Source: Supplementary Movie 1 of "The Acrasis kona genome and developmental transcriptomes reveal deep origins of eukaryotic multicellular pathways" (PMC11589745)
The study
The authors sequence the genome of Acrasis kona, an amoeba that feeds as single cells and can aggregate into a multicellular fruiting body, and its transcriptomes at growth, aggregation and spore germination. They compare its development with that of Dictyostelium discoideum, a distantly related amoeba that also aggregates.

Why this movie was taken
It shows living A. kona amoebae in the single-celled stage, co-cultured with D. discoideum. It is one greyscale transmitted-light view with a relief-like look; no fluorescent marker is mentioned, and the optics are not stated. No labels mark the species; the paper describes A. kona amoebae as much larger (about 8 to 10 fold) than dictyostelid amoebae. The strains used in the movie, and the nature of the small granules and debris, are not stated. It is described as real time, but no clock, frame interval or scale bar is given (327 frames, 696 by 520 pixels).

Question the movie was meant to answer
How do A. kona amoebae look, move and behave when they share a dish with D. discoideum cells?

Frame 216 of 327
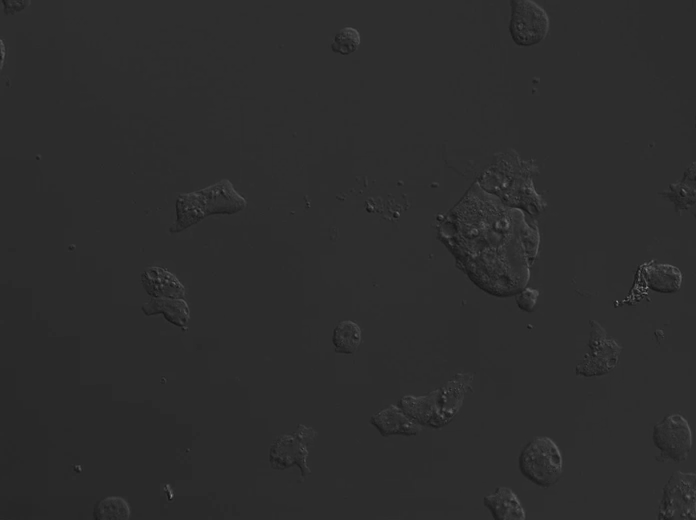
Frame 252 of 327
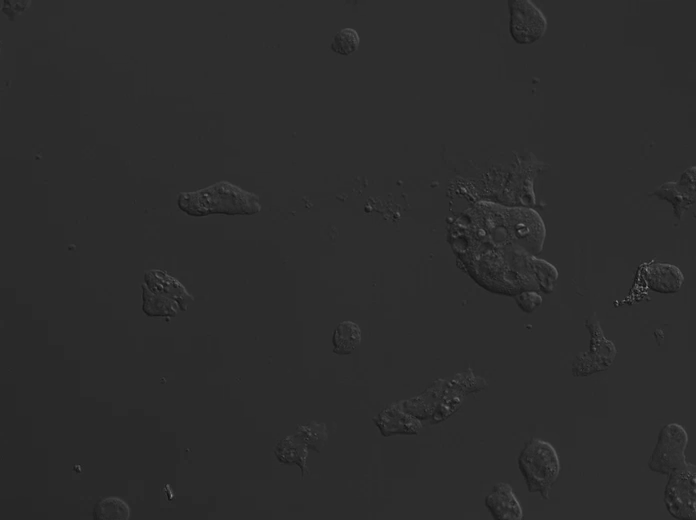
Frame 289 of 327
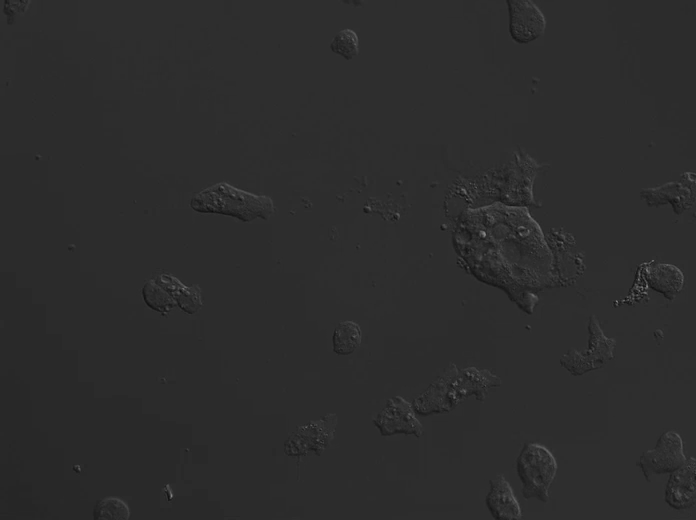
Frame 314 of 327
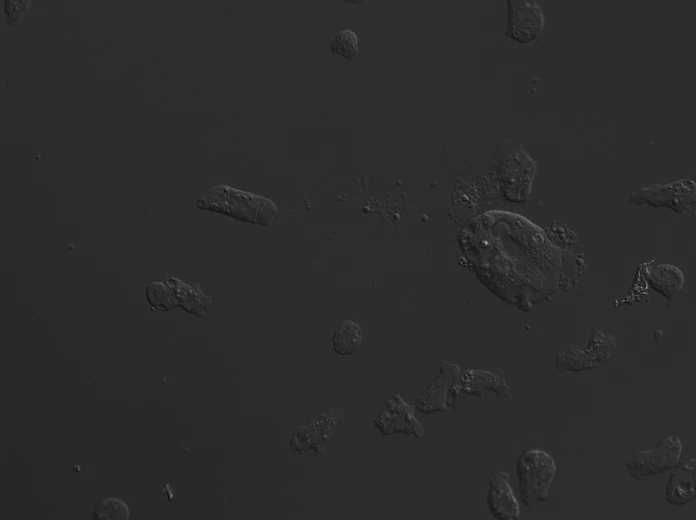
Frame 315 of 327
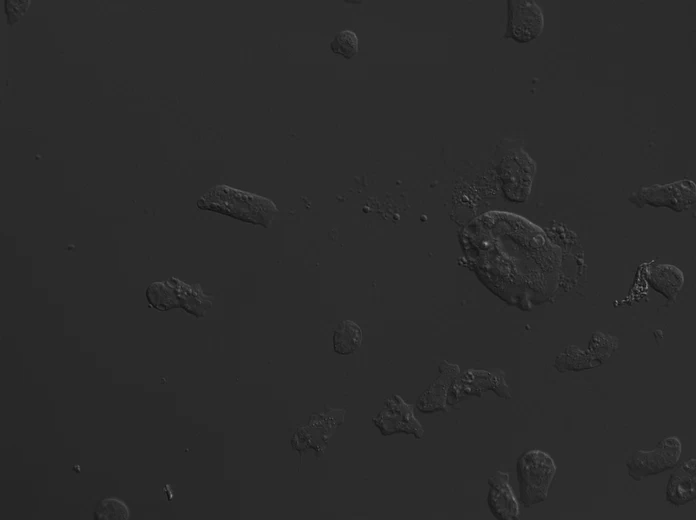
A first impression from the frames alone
Two neighbours in contact with probable Acrasis rupture abruptly. Seen: the rounded upper neighbour loses its outline between frames 239 and 240. The knob at the right edge, probably part of the bent neighbour, does the same between frames 272 and 273. Each leaves a spreading field of granules, and no comparable burst was seen among untouched cells. Established: Naegleria, a heterolobosean relative, makes pore-forming proteins that lyse other cells. Inference: contact-dependent killing by A. kona (lytic, mechanical or by partial ingestion) is possible and is not mentioned in the background. Fragile or dying cells, or an Acrasis lobe as the second source, remain possible.

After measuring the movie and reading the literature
Two neighbours burst against a large predatory amoeba
Two of three small amoebae (probably Dictyostelium) held against one much larger amoeba (probably Acrasis) burst open within a single movie frame, while none of seven small cells touching only each other did; what made them burst was not tested.

The cause of the bursts is untested: there is no dye, label, replicate predator or compression control. What can be checked is whether they happen and whether ordinary contact gives them.

They happen. One large amoeba, probably Acrasis kona by size, moves among smaller cells, probably Dictyostelium discoideum. The upper round neighbour has its outline in frame 239 and has lost it in 240, leaving granules and a pale ring to the end. A knob at the right edge bursts between 272 and 273; texture just outside it jumps from 0.8 to 4.1 while a distant cell stays flat. Neither falls on a compression keyframe, and no frame repeats.

Two of three clearly contacted neighbours burst, or two of four bodies with a small lower knob. The third neighbour left whole after about 160 frames, so contact is not sufficient. I then ran the missing control: seven small cells touching only each other, in three groups, gave no burst. One left-hand cell even slid across its partner unharmed. More than 120 pixels from the large cell, correlation never fell below 0.39, against 0.14 and 0.08 at the bursts. However, two of three against none of seven is weak (p about 0.07), with one shared predator, and the correlation is not specific beside the large cell, whose own pseudopods score as low.

The knob is better read as prey than as an Acrasis lobe. The bent neighbour is overridden, narrows to a strip, and the knob emerges from it at 223-238; the large cell's edge survives the burst. But the boundary is unclear at times, and strip texture did not change at the burst, so emptying of the covered part is not shown.

I favour rupture during predatory handling, about 65%. Squeezing or partial engulfment fits the second burst; rounding with a clear zone before the first could also be membrane permeabilisation. Coincidental death remains possible, as debris is already present in frame 1.

The authors already cite this movie for acrasids as aggressive micro-predators. The passages read describe no burst, and Fig. 1 shows no co-culture. The nearest opened paper is on Dictyostelium caveatum, which engulfs D. discoideum and sometimes leaves a living remnant. What remains new is rupture rather than ingestion, in two cells beside one predator. Labelled co-culture with a membrane-integrity dye and compression and conditioned-medium controls would decide it.

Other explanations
1. Contact-dependent chemical lysis (a sub-case of predation). For: rounding and a clear zone before burst 1, delayed abrupt loss. Against: 1 of 3 contacted cells survived; no molecular evidence here; a pro-saposin row in the Supplementary Information does not show a secreted lytic protein. About 20-25%.
2. Fragile or dying cells, coincidental contact. For: debris is already present in frame 1, beside the large cell and at about (466,258), of unknown origin. Against: 0 of 7 cells in small-cell contacts and no distant cell burst; the bent cell extended a pseudopod at frames 20-100. With two events coincidence is not excluded. About 20%.
3. Second burst is an Acrasis lobe or bleb. For: boundary unclear at frames 210-238; strip texture unchanged at burst. Against: granular contents, origin at the overridden strip, debris like burst 1, large cell apparently unharmed. About 15-20% for burst 2 only; if true, 1 of 3 neighbours burst.
4. Mechanical crushing under a thick cell without feeding, or confinement or light damage. Distant cells in the same field survive, but local squeezing is not separable from predation. About 10-15%.
5. Compression or focus artefact: excluded for both bursts, since debris persists and keyframes fall elsewhere.

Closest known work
Nearest opened: PMC1790701 (Dictyostelium caveatum; opened by keyword). Live imaging shows D. caveatum engulfing live D. discoideum within 2-3 minutes of contact, sometimes leaving an uningested living piece ('nibbling'). Same: amoeba predator, same prey species, partial ingestion. Differs: dictyostelid predator; no rupture in the passages read.
PMC11589745 (source; opened by keyword): same movie, predation asserted, burst not described in passages read.
PMC8296547 (Naegleria fowleri; opened by keyword): piecemeal ingestion and pore-forming Naegleriapores in a heterolobosean; pathogen/host setting, no amoeba prey.
PMC6495370 (Entamoeba trogocytosis kills human cells) and PMC11893160 (Vampyrella): abstracts only, not opened; related ideas, other organisms.
Left as new: filmed abrupt rupture of 2 probable D. discoideum cells beside 1 probable A. kona. No search hit reports it, but older acrasid literature outside open PMC was not readable.

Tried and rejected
Frame-difference ranking: dominated by the large cell's pseudopods. Patch correlation: found both bursts but also flags the large cell's own motion, so it clears only distant cells. Overridden strip texture: unchanged at burst 2; claim that the covered part emptied dropped. Upper-cell box texture: nearly unchanged at burst 1. Fisher tests: 2/3 vs 0/15 p=0.02 and 2/4 vs 0/15 p=0.035 use hand counts and untouched cells, the wrong control for contact; against the 7 cells in small-cell contacts 2/3 gives about 0.07 and 2/4 about 0.11 (hand calculation). None has independent replicates. 'Contact alone kills' rejected: one contacted neighbour survived. Mechanism tests (dye, labels, compression, conditioned medium) cannot be run. Distant and small-cell groups were checked visually in sampled frames, not every frame. No times in seconds, as there is no clock.

